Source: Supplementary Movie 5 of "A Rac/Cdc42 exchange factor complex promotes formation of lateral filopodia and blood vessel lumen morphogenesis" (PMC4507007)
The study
The authors grow human umbilical vein endothelial cells (HUVEC) on a confluent layer of human dermal fibroblasts, a coculture in which the endothelial cells form tubules. They deplete Rho-family GTPases and their exchange factors, including the Rac1 exchange factor DOCK4, and test what these do in blood vessel formation.

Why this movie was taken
It is the control for a matching movie of DOCK4-depleted cells. HUVEC were infected with an empty lentivirus carrying EGFP, with no knockdown, and filmed from 5 days after seeding. Green is EGFP, which fills the endothelial cells; the fibroblasts underneath are unlabelled and appear black. Single panel, time-lapse on an inverted microscope, one frame per hour for about 36 h. The printed clock appears to be hours:minutes:seconds and reads 03:00:00 in the first usable frame and 36:00:00 in the last. No scale bar is given.

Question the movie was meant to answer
How do the shape, protrusions and connections of control endothelial cells and tubules behave over this period?

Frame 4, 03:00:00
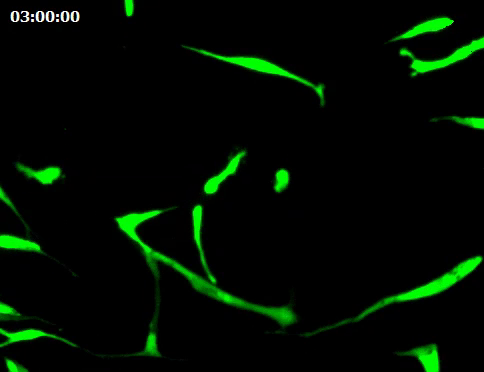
Endothelial cells here are partway through building a vessel-like network on a living fibroblast bed. In this coculture, fibroblasts supply matrix and growth factors, and HUVEC elongate, migrate, adhere end to end through junctions such as VE-cadherin, and can later form lumens. Rho-family GTPases drive the shape changes: Rac1 promotes actin-rich protrusion, Cdc42 filopodia and RhoA contraction, although in fibroblasts all three also act at the leading edge (PMC4766498). Exchange factors such as DOCK4 decide where and when Rac1 is switched on. With empty virus these controls should retain DOCK4, so they give the baseline for protrusion, contact and branching.

The network is sparse and mostly unconnected. Many cells are bipolar spindles, and a few have forked ends that are probably exploring. One longer cord, likely several cells, carries a thin side branch to a triangular cell. Above it, a single-looking spindle at 00:00 narrows in its middle and parts by 02:00 into a short central spindle and a slender cell of similar size. They may be sisters, since some cell types divide while elongated in 3D matrix (PMC4872764), or overlapping cells pulling apart. By 03:00 the slender cell has extended a tip to, or very near, the cord. A nearby compact cell lacks visible processes, so polarisation varies. EGFP fills cytoplasm, so it shows shape but not junctions or lumens; apparent contact may be overlap, and the thinnest filopodia may go undetected.

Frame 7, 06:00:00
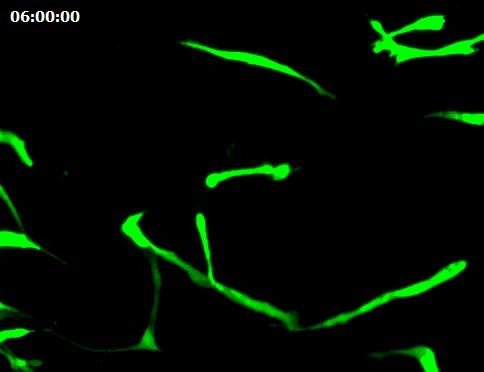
The endothelial cells are now finding one another: protrusions search, and those that meet a neighbour tend to persist while others are withdrawn. The short central spindle keeps its rounded rear almost in place, swings its leading process toward the compact cell, splays the tip at 05:00 and reaches it by 06:00, when a thin process projects from the compact cell's far side. Steering could reflect a guidance cue, fibroblast-matrix alignment or chance. At the upper right, the forked cell remakes its prongs hourly, meets the neighbouring spindle by 05:00 and loses an off-axis prong by 06:00, as expected if local Rac1-driven actin growth competes with retraction.

The long cell beside the cord draws its blunt rear inward while its thin process thickens, bringing cytoplasm toward the cord's end, probably through RhoA-driven contractility. The cord's opposite end shortens its free arm. The slender cell's tip stays on the cord throughout, favouring adhesion over chance overlap, though junctions remain unlabelled.

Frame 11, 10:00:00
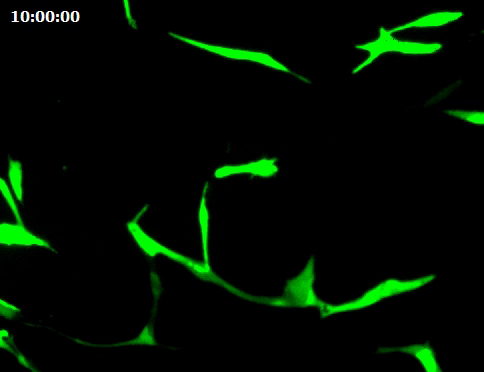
The endothelial cells are testing and rebuilding their connections: the thin bridge between cord and long cell breaks by 07:00, then re-forms by 09:00 through broader protrusions. This weakens my earlier suggestion that contacts tend to persist; first contacts can be reversible, probably because pulling exceeds immature adhesion. During the gap, the long cell splays short fingers toward the cord, while the cord's end cell raises a side lamella. Both sides then meet, and the link holds at 10:00, although EGFP cannot show whether junctions have matured.

That end cell spreads into a pointed sheet as the cord behind it thins, suggesting cytoplasm moves into a protrusive, probably Rac1-driven front that could start a branch. The slender cell stays anchored to the cord while its blunt free end sharpens and extends toward the central pair. A very faint strand already spans that gap, so the process seems to follow a remnant of the earlier link, perhaps a retraction fibre. The central pair shortens into a compact rod and puts out small protrusions again by 10:00, so contact has not silenced its edge.

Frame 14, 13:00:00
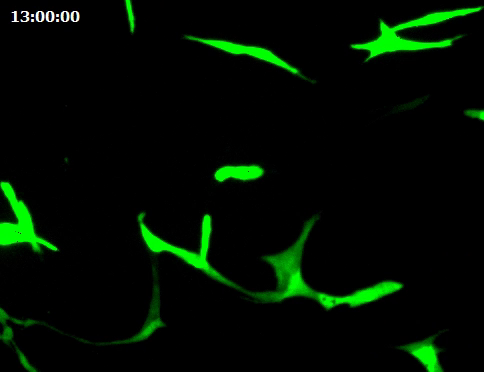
The endothelial network is now branching at one end while its long cell draws in toward the contact. The cord's end cell supports the branch suggested earlier: its pointed sheet lengthens into an arm, a ragged lamella opens on the arm's side by 11:00, and by 13:00 this has become a second point. Forking of this kind fits local, probably Rac1-driven actin assembly at two competing fronts, and either may yet be withdrawn.

The long cell keeps its link to the cord while its free tail shortens and its body shifts toward the contact, as if the junction were bearing load. Small dark spots at that contact could be vacuoles or gaps between protrusions.

The slender cell's free tip bends toward the central pair at 11:00, then collapses by 12:00, and its body shortens toward the cord; the faint strand across that gap fades below detection by 13:00. Its extension was therefore exploratory, not a lasting bridge. The central pair also loses its protrusions and rounds into a smooth rod, so its renewed edge activity was brief. At the left edge a loose spindle draws alongside the local cluster and its tip merges with it.

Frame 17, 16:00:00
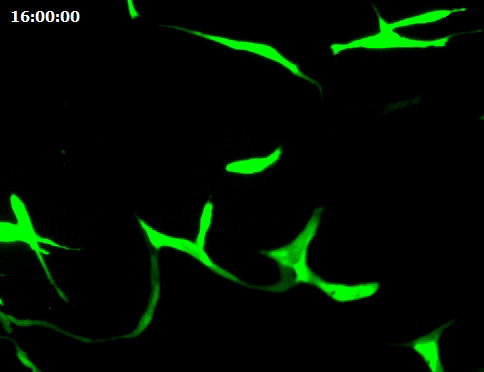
The endothelial cells are smoothing some contacts into cords while another link weakens and free ends keep searching. The triangular cell on the side branch loses its spur and draws into a curved strand, its bridge to the cord filling with cytoplasm. Tension along the strand, probably RhoA-driven, would smooth it this way.

At the other end, both fork points survive as the sheet between them narrows, so the branch is consolidating. A bright body now stands out against a dimmer base joining the cord, so what I called one end cell is probably two overlapping cells with different EGFP levels. The long cell shortens further into its contact, which broadens. The cord's neck just behind this branch thins, its faintest point losing roughly two-fifths of its EGFP signal since 13:00.

The central rod's quiet spell was temporary: one end splays by 15:00, then resolves into a single process as the rear advances. From 14:00 a long, thin process emerges across the left cluster in line with the spindle that joined it, so it is probably that cell's leading process passing over or through. Other processes lengthen there in the last hour; none clearly reaches a partner.

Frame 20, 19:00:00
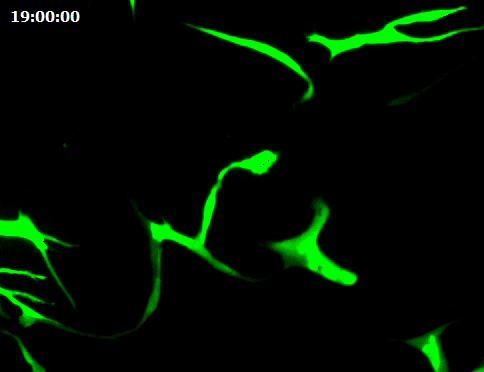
The endothelial network is rewiring: it gains a link on one side of the cord while one on the other side fades away. The slender cell, still anchored to the cord, re-extends its free end with a small splayed tip by 17:00. By 18:00 a thin bridge joins it to the central rod's formerly rounded rear, and it thickens within the next hour. This bridge crosses the gap where a faint strand joined the two cells earlier, so they may be renewing an old contact. The rod then loses its leading spike and rounds up at that end, as if contact or tension on the rear had overridden its forward polarity. The slender cell's earlier collapse was therefore a failed attempt, not the end of its search.

Meanwhile the cord's neck to the branched end thins to a thread at 18:00 and is no longer detectable as a continuous link at 19:00. It has either parted or become too thin for EGFP to show. The branched cells and the long cell draw into a thicker, Y-shaped unit, probably through actomyosin tension that also strained the neck. The upper spindle bends its near tip into a hook by 19:00. The forked pair loses its off-axis prong while its free end splays.

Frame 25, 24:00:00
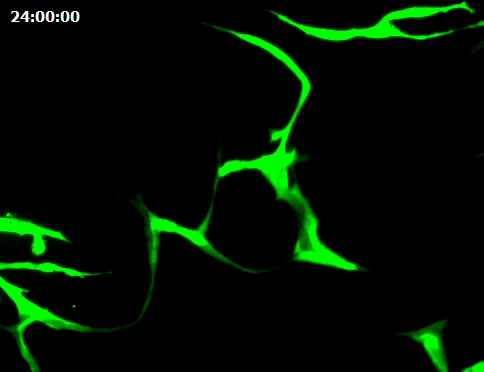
The endothelial cells have now closed a ring, joining three separate units into one polygonal mesh around cell-free ground, which is not a lumen. The central rod puts out a brief spike at 20:00, while the branched unit's upper arm fans into a broad, thin lamella, probably Rac1-driven. The upper spindle straightens its hooked end into a process. By 22:00 all three meet at the rod, and over the next two hours cytoplasm fills both bridges. The rod's earlier rounding was therefore a pause, not a lasting loss of polarity.

The ring's last side is very weak. A faint strand becomes visible across the cord's neck around 22:00 and brightens slightly by 23:00. It follows the old line, so it is either a rebuilt link or a thread that had thinned below detection. The slender cell's body moves off the cord toward the rod, leaving only a thin tether behind, as expected if tension or traction favours the new junction. The side-branch cell's cytoplasm also climbs toward the cord, thinning its foot.

Elsewhere, the forked pair resolves its splayed end into one tapering process, and the left cluster pulls a long, partnerless process back to a knob, while a neighbouring one lengthens.

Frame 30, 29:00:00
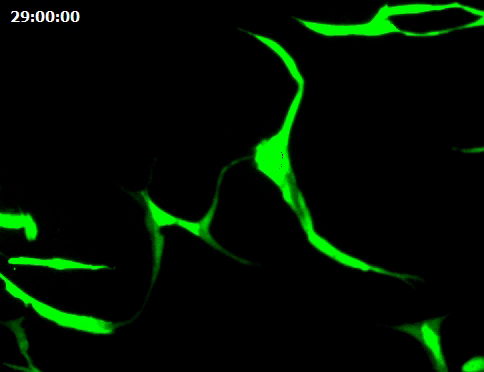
The endothelial cells trade the closed ring for a continuous cord. By 27:00 the faint strand across the old neck has parted, and the cord's stump shortens afterwards. The slender cell's bright body meanwhile travels along its bridge and merges into the three-way contact by 27:00, leaving a long, thin tether to its old anchor on the cord. With the hub's ragged protrusions withdrawn, the spindle above, compact hub and branched unit below form one smoother line, and the spindle starts drawing in its far tip. The lower arm extends and splays fine fingers by 29:00, so quieting at the contact coexists with protrusion at the free end. Contractility at the hub with Rac1-driven growth at the tip could explain this.

The forked pair closes a small loop at 25:00: its upper arm hooks over and meets the lower strand, and the contact holds to 29:00.

At the left, the bright cell on the long thin strand loses its downward branch and shifts cytoplasm toward that strand, leaving a dimmer, probably separate cell behind. The process that lengthened earlier proves to belong to a spindle: its rear thins and detaches by 28:00 while the tip barely advances, suggesting rear release rather than rapid migration. The knobbed cell beside it sprouts a brief spike, then retracts to a blunt end.

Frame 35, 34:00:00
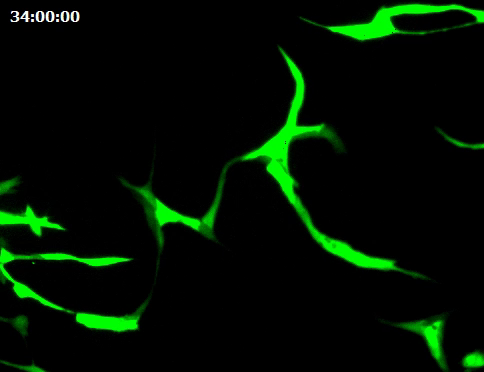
The endothelial cells keep reopening settled regions: the compact hub sprouts again, so its smoothing into one line was only a pause. A faint lamella appears on its outer side at 32:00 and by 34:00 is a hooked arm, probably through renewed local Rac1 activity. The upper spindle continues to withdraw its far tip. The tether between hub and cord fills from both ends: cytoplasm gathers at the cord end from 30:00, and the hub pushes a bright wedge into it by 33:00. A notch now separates hub from lower unit, suggesting distinct cells still touching or overlapping. The lower arm's body advances as its splayed fingers become one taper, while the cord's dim stump shortens.

At the left, the blunt cell grows a branch that reaches the spindle by 32:00, lets go and collapses into a ragged stub by 34:00, another failed contact. The spindle, whose rear had detached, reconnects toward the left cells by 33:00 and thins between two swellings; whether it is one cell or two is unclear. The bright cell on the thin strand withdraws a brief spur and slides along it, drawing its rear link into a thread, as actomyosin-driven rear retraction would. The dim cell below draws its own link to a neighbour into a hair-thin thread, which is broken by 34:00.

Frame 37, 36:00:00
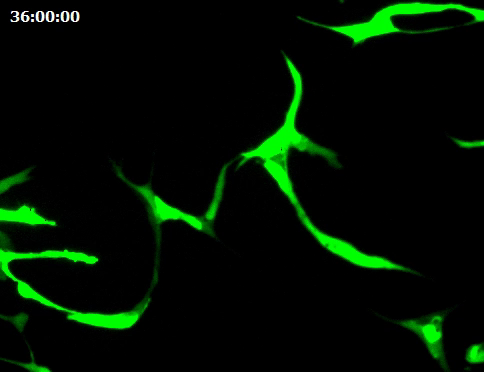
The endothelial cells end the film still trading protrusions for connections. The left-hand spindle, having reconnected at its rear, now pulls its free tip back to a blunt, beaded end while its two swellings merge, consistent with actomyosin retraction toward the contact. The neighbouring stub resorbs its star-like prongs, bears fine hair-like protrusions at 35:00, then loses most of them by 36:00.

The bright cell on the thin strand reverses course. It sprouts a rear spur at 35:00 and spreads back along the thread, which thickens, while a point extends up the thin strand. The rear retraction I inferred therefore stopped short of detachment. At the hub, bright cytoplasm leaves the hooked arm but a dimmer arm remains, suggesting either a thinning protrusion or a second, dimmer cell. Cytoplasm in the tether now concentrates in its cord half, ending in a sharp edge there, while the tether thins near the hub and small prongs appear beside it. The tether may therefore be part of a distinct cell.

Below the left cells, the dim cell re-forms its lost link to a neighbour as a fine process at 36:00. Control cells thus keep a connected but fragile path here, remodelled continually rather than matured into a stable mesh.

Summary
HUVEC on fibroblasts build a network by extending protrusions, keeping some contacts and pulling on them. This cycle probably pairs Rac1-driven actin growth with RhoA-driven contraction, though EGFP shows only cell shape.

Before 03:00 one long spindle parts into a central rod and a slender cell, perhaps sisters. At 03:00 most cells are separate spindles beside one short cord. The cord's bridge to the long cell breaks by 07:00 and re-forms by 09:00. The cord's end then spreads and forks, giving a branched unit. By 18:00 the slender cell, anchored on the cord, bridges to the rod, while the cord's neck thins until it is undetectable at 19:00. Around 22:00 the upper spindle, rod and branched unit meet, and a faint strand across the neck briefly closes a ring. That strand is lost by 27:00, as the slender cell's body moves into the hub and leaves a tether to the cord. A continuous line runs through the compact hub at 29:00, and the hub sprouts a new arm by 34:00. At 36:00 a thin path still links the hub, tether, old cord and left-hand cells. Connectivity grows overall, but individual links turn over within hours.

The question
The movie answers this partly. Control cells are mostly elongated, with one or a few tapering processes. Their tips splay, fork, resolve into one process or withdraw within hours (10:00, 19:00, 29:00). Broad lamellae appear at branch sites, as at 10:00 and around 21:00. Contacts form repeatedly. Some last: the slender cell's anchor on the cord persists from 03:00, though only a tether remains there after its body leaves. Others fail, such as the cord's neck by 27:00. Free tips stay active in cells that are already connected (29:00, 36:00).

One field without junction, lumen or Rac1 markers cannot separate adhesion from overlap, show tubule maturation or give general rates. DOCK4's role needs the matching knockdown movie, whose legend reports that anastomosis still proceeds, so contact formation here should not be credited to DOCK4.

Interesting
1. The upper-right cells enclose a small loop at 25:00. One strand stays thick; the other, already thin by 22:00, fluctuates and is faintest at 35:00 to 36:00. This could be early pruning of a redundant link, or cytoplasm shifting between cells. Confidence is low to moderate. Longer filming with VE-cadherin and lumen markers would test it.

2. Faint strands can outlast or precede visible links. One spans the gap between rod and slender cell until about 12:00, and a bridge forms across that gap by 18:00; another reappears along the old neck at 22:00. They may be retraction fibres or matrix tracks that favour reconnection. The strands are clear but the cause is a guess, and in rodent cornea, long-abandoned basement-membrane sleeves were not reused (PMC6863948). Membrane and live collagen IV or laminin labels, with laser-cut links, would test it.

3. The triangular lower-right cell's body barely moves from 10:00 to 36:00, while its thin arms extend and withdraw. Dark spots appear in its bright body by 34:00, one ring-like at 36:00. It could be a stationary cell forming a vacuole, or two overlapping cells. Its fixed body is fairly certain, the vacuole weakly so. Confocal stacks with membrane, nuclear and fluid-uptake dyes would distinguish these.

